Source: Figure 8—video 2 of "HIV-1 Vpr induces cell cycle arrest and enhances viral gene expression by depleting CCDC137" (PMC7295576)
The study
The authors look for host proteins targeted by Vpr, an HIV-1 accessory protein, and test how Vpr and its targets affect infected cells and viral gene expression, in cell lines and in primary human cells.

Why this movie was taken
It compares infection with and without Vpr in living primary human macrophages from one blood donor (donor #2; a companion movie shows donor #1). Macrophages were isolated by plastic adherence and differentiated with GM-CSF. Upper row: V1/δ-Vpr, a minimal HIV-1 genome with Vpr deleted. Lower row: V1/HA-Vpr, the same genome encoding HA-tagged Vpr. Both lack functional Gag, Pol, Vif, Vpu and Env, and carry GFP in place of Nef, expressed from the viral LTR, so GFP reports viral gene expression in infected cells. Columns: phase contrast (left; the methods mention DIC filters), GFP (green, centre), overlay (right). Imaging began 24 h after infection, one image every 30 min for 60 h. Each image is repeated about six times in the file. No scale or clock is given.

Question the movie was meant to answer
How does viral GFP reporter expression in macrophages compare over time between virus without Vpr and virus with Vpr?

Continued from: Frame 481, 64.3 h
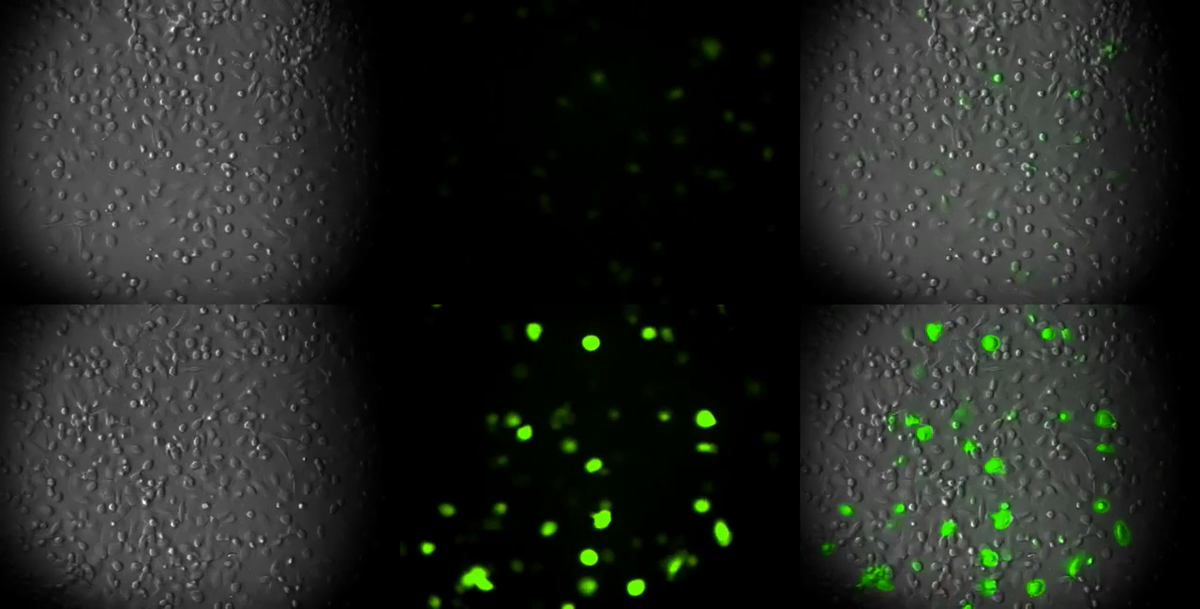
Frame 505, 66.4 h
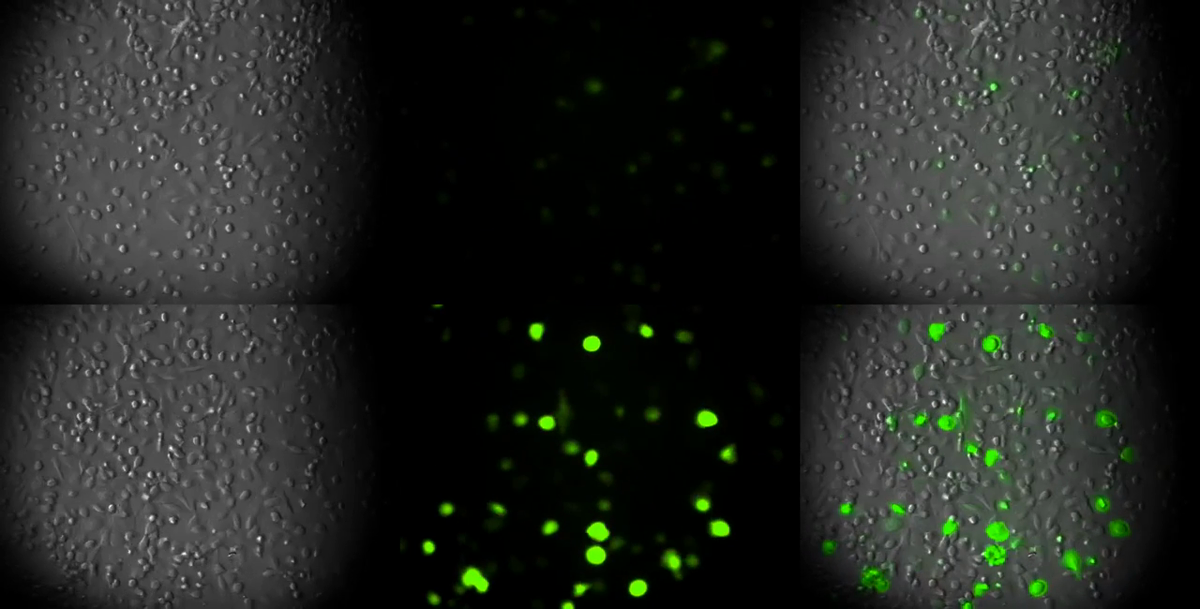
Strongly expressing macrophages keep migrating through transient contacts. The bright cell that had reached its upper neighbour touches it, slides past and moves on steadily by roughly a cell-width, stopping beside a dim positive. That dim cell narrows from a broad, spread shape to a thin spindle, probably as it polarises or is displaced. The two cells of the former elongated patch drift further apart, consistent with overlapping cells separating.

The compact macrophage absorbs the last of its retracted arm by about 65.3 h, then creeps toward the round cell below until they nearly touch. Its contraction therefore led into slow migration rather than arrest. The round cell shifts slightly but still has not re-spread after almost 9 h, while its retained GFP continues to argue against lysis. Near the right edge, another positive changes from a flat bar to a wedge as it crawls outward.

Without Vpr, about 35 positives are detectable but almost all are dim. The central one gains GFP a little further, while some others look dimmer as the field background falls back, so the gap in brightness persists.

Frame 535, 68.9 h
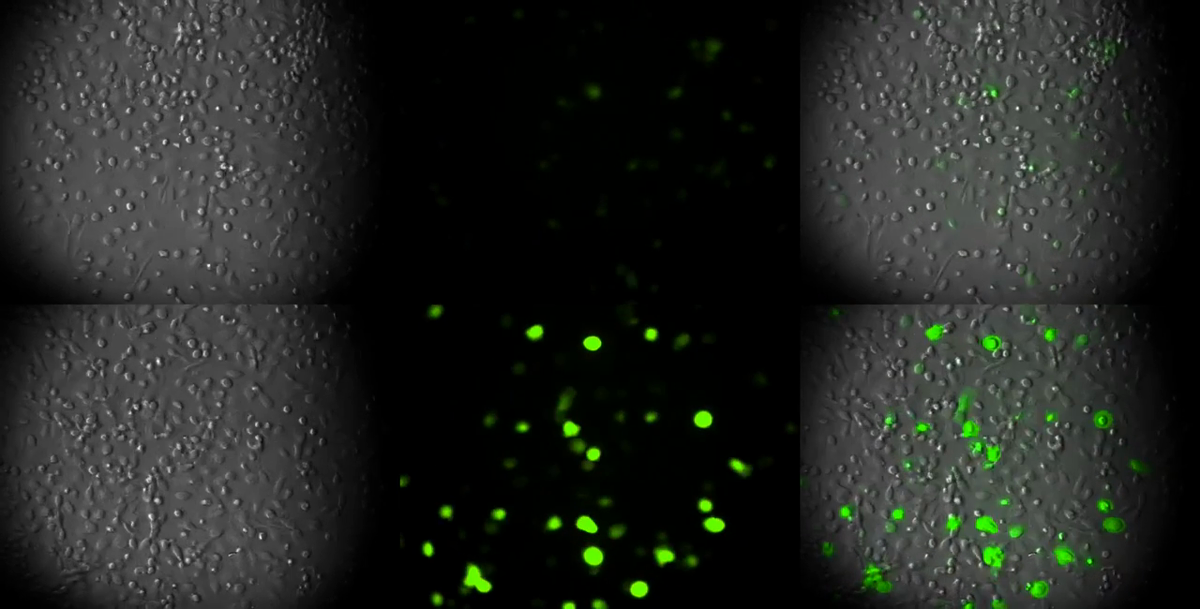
Strongly expressing macrophages are touching neighbours and then redirecting. The compact cell meets the round one at about 67.2 h and tapers against it by 67.6 h. It then separates by 68.0 h, elongates and moves away, a sequence that resembles contact repulsion, though ordinary random turning could do the same. The round cell remains bright and unspread after more than 11 h.

Higher up, the bright migrating cell passes beneath its dim neighbour and continues toward another positive. The neighbour changes from a thin spindle to a broader, more compact body, so its narrow shape was temporary and its extra brightness may be thickening. To their right, a smaller positive contracts and shifts by 67.2 h, then returns by 68.5 h. The thin tail it briefly leaves is gone by 68.9 h, consistent with rapid repolarisation and rear retraction.

A positive cell crawls in from the culture's upper edge, so it is not a new expresser. Without Vpr, more than thirty macrophages are detectably positive but nearly all are dim; the gap is now much more in brightness per cell than in number.

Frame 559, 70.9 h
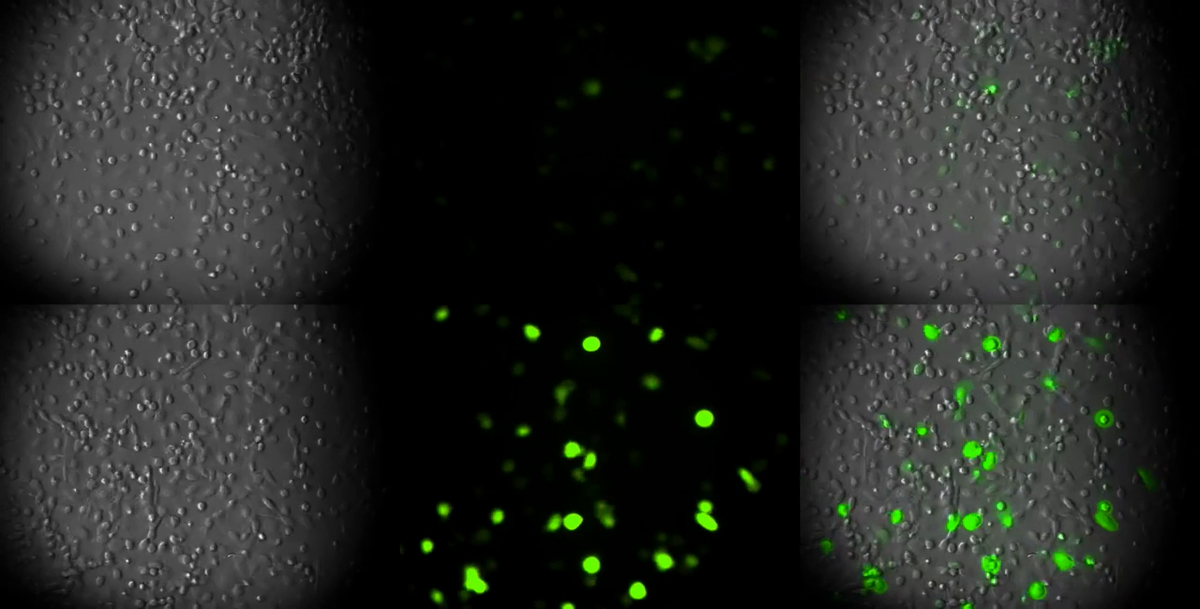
Strongly expressing macrophages keep crawling from one neighbour to the next while holding their GFP. The upper bright migrant advances about one cell-width toward the next bright cell and overlaps the dim cell between them. By 70.6 h the dim cell no longer resolves separately and the migrant briefly looks broader; overlap explains this more readily than fusion, and the two bright bodies remain distinct. The compact cell that left the round one continues away, loses its elongated shape and meets a different positive neighbour, so contact does not consistently repel these cells. The round cell shifts slightly but remains unspread after more than 13 h.

A dimmer positive cell near the centre-right moves more than a cell-width between 69.9 and 70.6 h, appearing large and diffuse, then is compact again by 70.9 h. It probably loosened its adhesions and lifted out of focus before resettling, though brief flattening is possible; its recovered signal argues against lysis.

Without Vpr, the central macrophage keeps gaining GFP slowly and remains the exception: of about thirty detectable positives, nearly all stay dim, so the gap in brightness persists.

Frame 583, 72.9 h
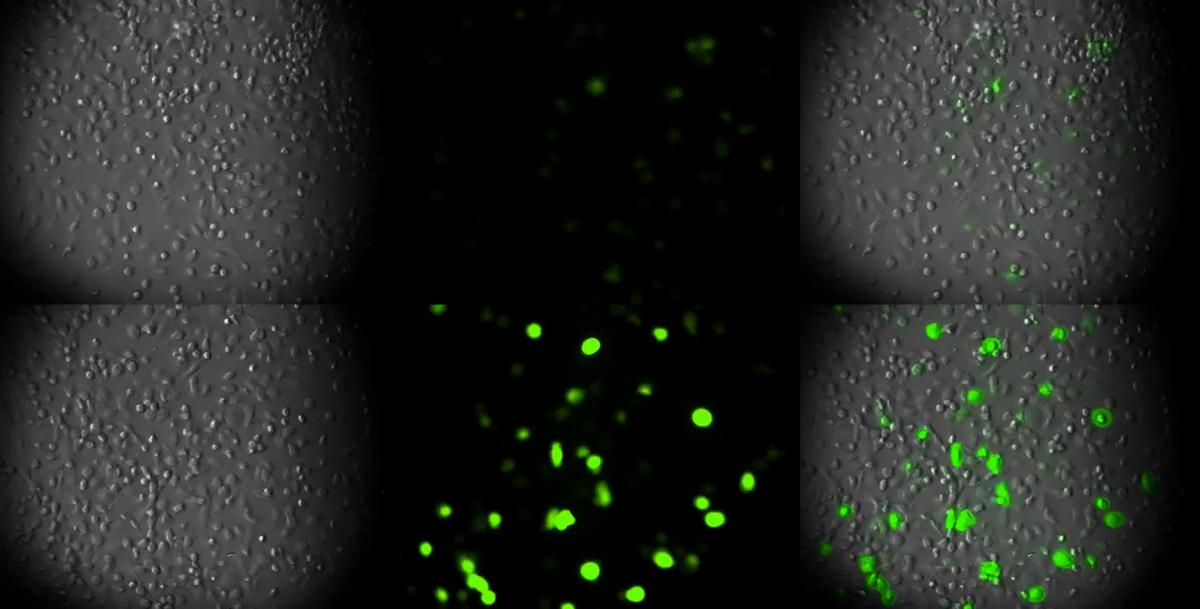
Strongly expressing macrophages are pulling out of close contacts as intact, separate cells. The upper migrant reverses instead of reaching its bright neighbour. The dim cell it had covered reappears between them by 71.9 h, small and compact, and by 72.9 h the migrant has withdrawn on the far side as a narrow spindle. That confirms overlap rather than fusion, and the dim cell's GFP remains far below the migrant's, so the two have not mixed cytoplasm.

Near the lower edge, a crowded positive patch likewise resolves into a chain of about three bodies, more likely separating than dividing. Elsewhere two dimmer positives draw together and no longer resolve by 72.6 h; overlap is again the simplest reading. Toward the right, elongated positives shorten into compact bodies, probably by retracting their ends, with GFP retained.

Without Vpr, the central macrophage has climbed slowly since about 55 h to more than ten times its first detectable GFP, so late activation without Vpr does occur. Nearly all of the other thirty or so positives stay dim.

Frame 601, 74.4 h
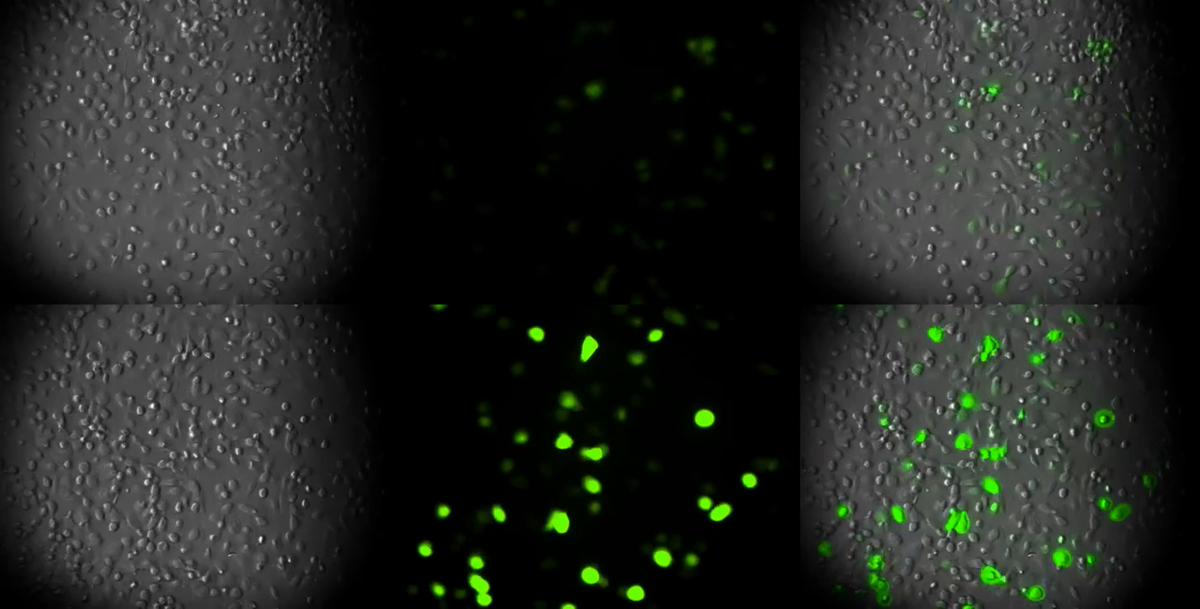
Macrophages expressing high levels of virus-encoded GFP continue to migrate by cycles of stretching and compaction, with no clear new rise in viral expression. The narrow migrant that had withdrawn from its bright neighbour shortens into a compact body by 73.9 h and stays bright, probably as actomyosin contraction pulls in its ends. The dim cell between them moves against the neighbour and forms one elongated patch, again best read as contact or overlap.

Toward the upper right, a moderate positive crawls about two cell-widths. It stretches into a thin, irregular body by 73.9 h, then gathers itself by 74.4 h. It is dimmer afterwards, perhaps through focus or flattening, but its remaining GFP argues against lysis. Below the migrant, a diffuse patch resolves into a bright body and a small dim one, more likely overlapping cells separating than division.

Without Vpr, a faint positive near the lower edge elongates, showing motility too, but expression remains weak.

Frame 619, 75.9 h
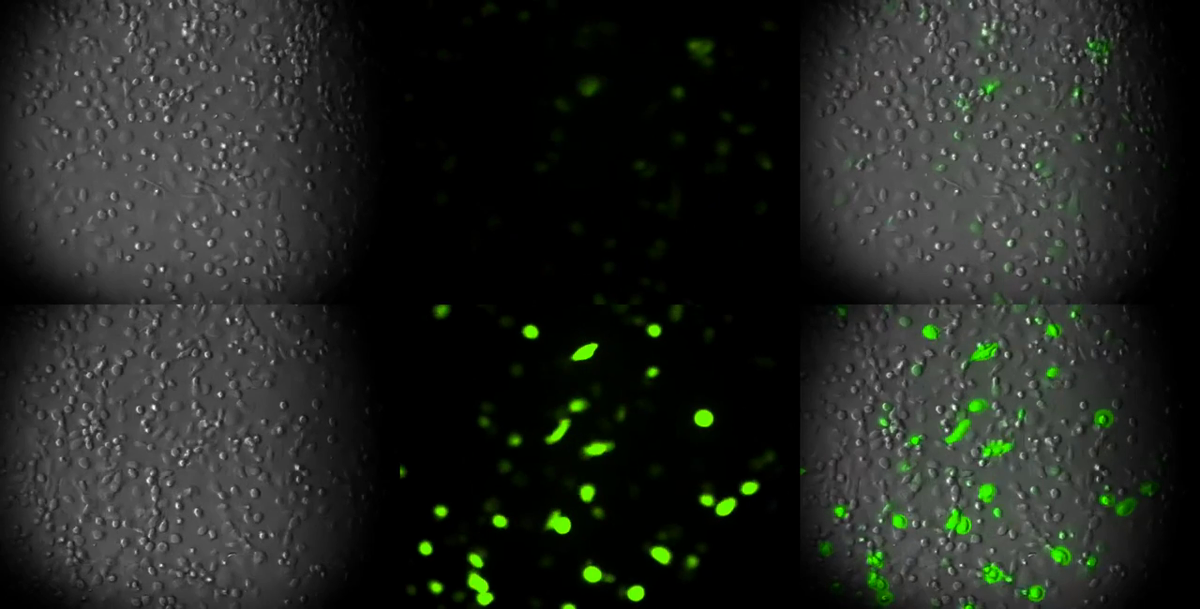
Macrophages with strong virus-encoded GFP begin another round of polarisation, showing that their compact state is a phase of migration rather than an end point. The migrant that had become compact by 73.9 h lengthens from 74.9 h into a curved spindle by 75.9 h, with one end reaching toward the moderate cell above. Its centre moves little, so actin-driven protrusion is probably leading while the body stays anchored. The wedge-shaped bright cell near the top also narrows into a spindle and swings its long axis, suggesting that it is repolarising.

The diffuse, dimmed positive toward the upper right, apparently the one that stretched before 74.4 h, moves about a cell-width and becomes compact and brighter by 74.9 h. This favours focus or flattening over GFP loss. The moderate cell above the migrant also compacts and brightens, so its gain need not mean new synthesis.

Without Vpr, the central positive spreads and dims slightly, with its total GFP nearly unchanged, so its climb has paused rather than reversed. The elongated cell near the lower edge shortens by 75.4 h at the culture's margin and is probably crawling out of view, not losing its GFP.

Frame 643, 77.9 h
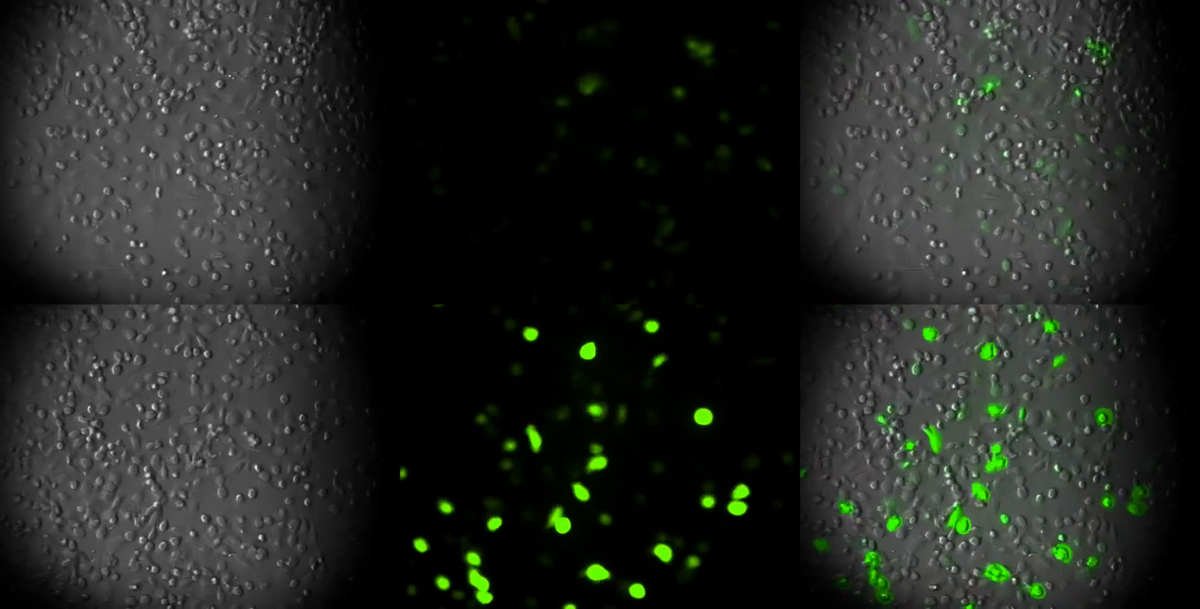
Strongly expressing macrophages finish this round of stretching by retracting, and the spindle shapes do not reliably predict where they go. The curved migrant does not follow the end reaching toward the moderate cell above. It pulls that end back and gathers about a cell-width away on the opposite side by 76.9 h, then stretches along a new axis by 77.9 h. The last note's leading protrusion was therefore probably the losing end, drawn in by actomyosin contraction. The bright spindle near the top holds its shape until 76.9 h, then rounds by 77.6 h with almost no net movement, so its polarisation was abortive.

The dim cell merged with the migrant's former bright neighbour separates again by 77.6 h, still much dimmer, which supports contact or overlap without cytoplasmic mixing. Two bright cells toward the right draw together but remain distinct.

Without Vpr, about forty macrophages are detectably positive, but only a handful exceed a dim level and the central one holds steady, so there is no late surge in viral expression.

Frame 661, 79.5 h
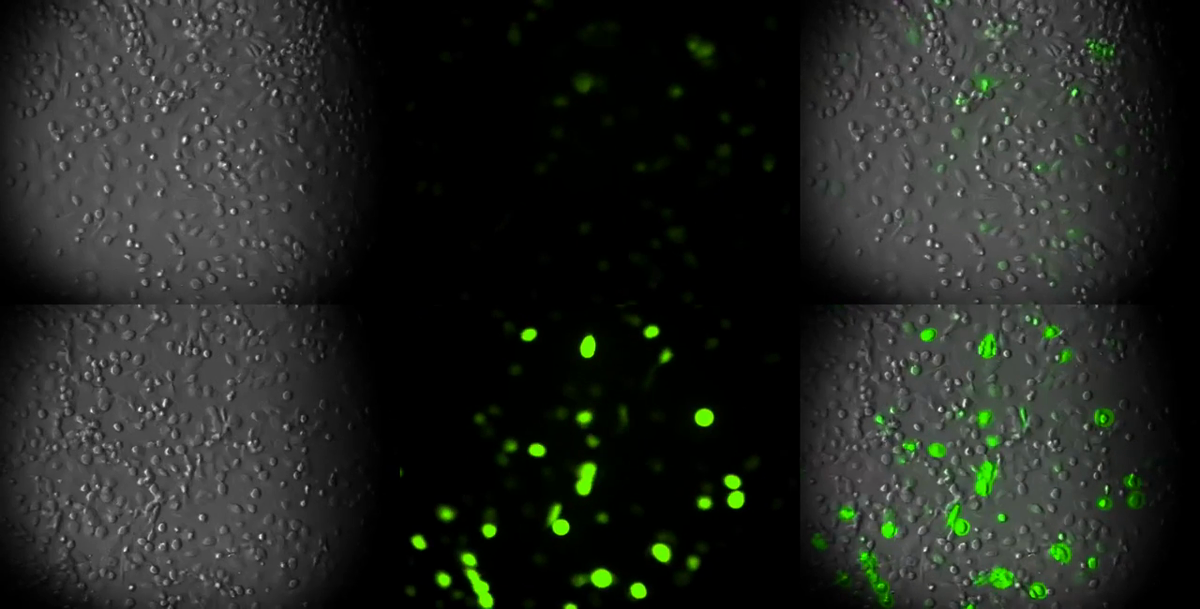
Strongly expressing macrophages continue to exchange contacts. The bright neighbour of the dim cell moves off it, leaving a clear gap, and approaches another bright cell below. The pair touch by about 79.0 h and form one two-lobed patch by 79.5 h. The waist between the lobes suggests adhesion or overlap, as in earlier pairs that later separated, and this virus lacks the functional Env that would drive fusion.

The spindle-shaped cell to their left, probably the migrant, stays stretched until 78.5 h, then draws its upper arm into its lower end and is compact by 79.5 h. This is consistent with rear adhesions releasing and actomyosin contraction pulling the arm in. The bright cell near the top lengthens again into an ovoid, so its earlier rounding was only a pause. Toward the upper right, a positive cell keeps a faint, thin process, perhaps a tail that is still adherent.

Without Vpr, positives are many but dim: about forty are detectable against some sixty-five with Vpr, yet only four are moderately bright against about thirty.

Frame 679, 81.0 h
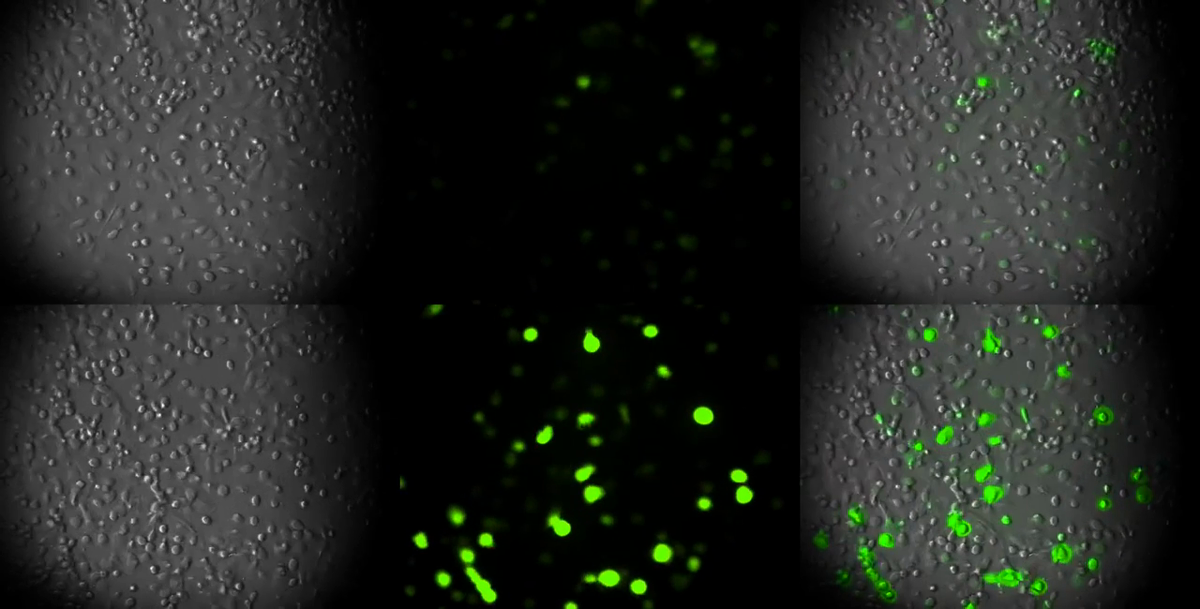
Strongly expressing macrophages are releasing contacts and repolarising, while viral expression shows no clear new rise. The two-lobed pair narrows at its waist by 80.0 h and is two separate bright cells by 80.5 h, so this too was contact or overlap, not fusion. The compact migrant pushes out a bulge on its upper side at 80.5 h and is elongated along that axis by 81.0 h, probably a new actin-driven front.

The bright cell near the top gathers most of its cytoplasm at its lower end by 81.0 h, leaving a small stub above, as expected if contraction is drawing in that end. The positive toward the upper right moves about a cell-width to the side bearing its thin process, which fades, so my suggestion of a trailing tail was probably wrong: it may have been a leading or anchoring extension. A positive cell also crawls in at the culture's upper edge.

Without Vpr, the central positive becomes compact between 79.5 and 80.0 h. Its peak brightness doubles while its total GFP rises by only about a quarter, so this is mainly shape or focus. Even so, after its long climb it now matches a moderate Vpr expresser; most others remain weak.

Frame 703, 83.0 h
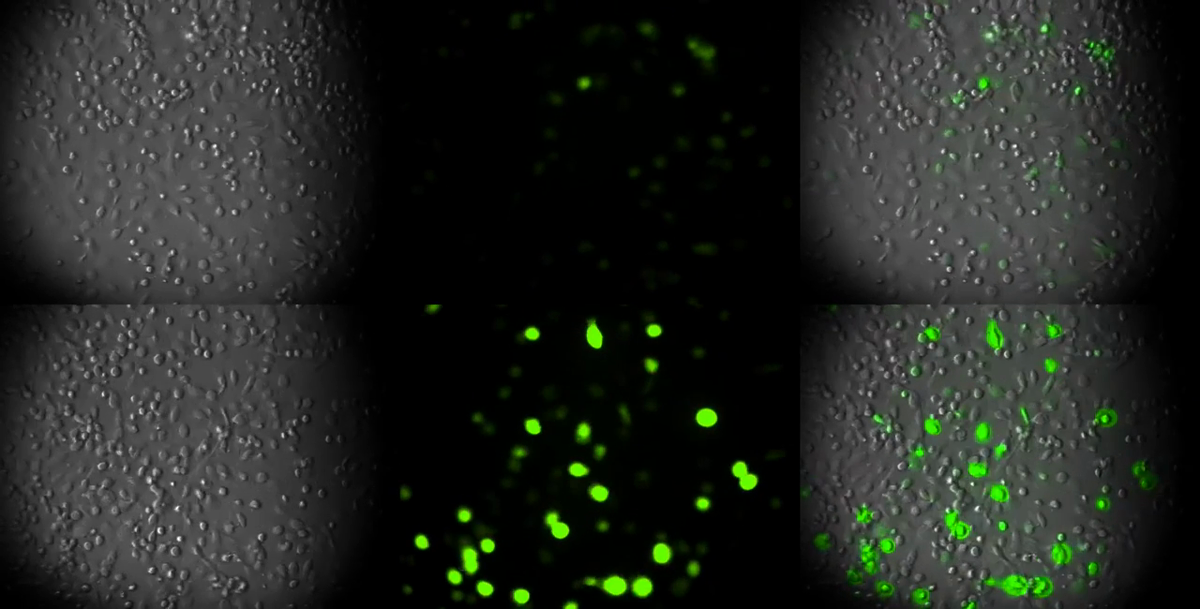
Strongly expressing macrophages are mostly dispersing from contacts while keeping their GFP. Near the lower edge, the positive chain loosens: its lowest cell has broken away by 82.0 h and is roughly two cell-widths off by 82.5 h, the next one follows to stand alone, and the upper two draw together again by 83.0 h. This supports a file of touching individuals rather than a fused cell. Two other bright cells there draw together by about 82.0 h but resolve again by 83.0 h, and the pair near the right edge separates and touches again, so contacts last only an hour or so.

The migrant loses its elongated shape by 81.6 h, then creeps about a cell-width up and away from the crowd, the side where it had bulged, consistent with a protrusion that held and became the front. The bright cell near the top does not draw in its stub as I suggested; its body stretches back toward it instead.

Without Vpr, a dim positive appears to crawl in from the upper edge, so it is probably not a new expresser. More than forty are now detectable and nearly all stay dim, so the gap in brightness persists.

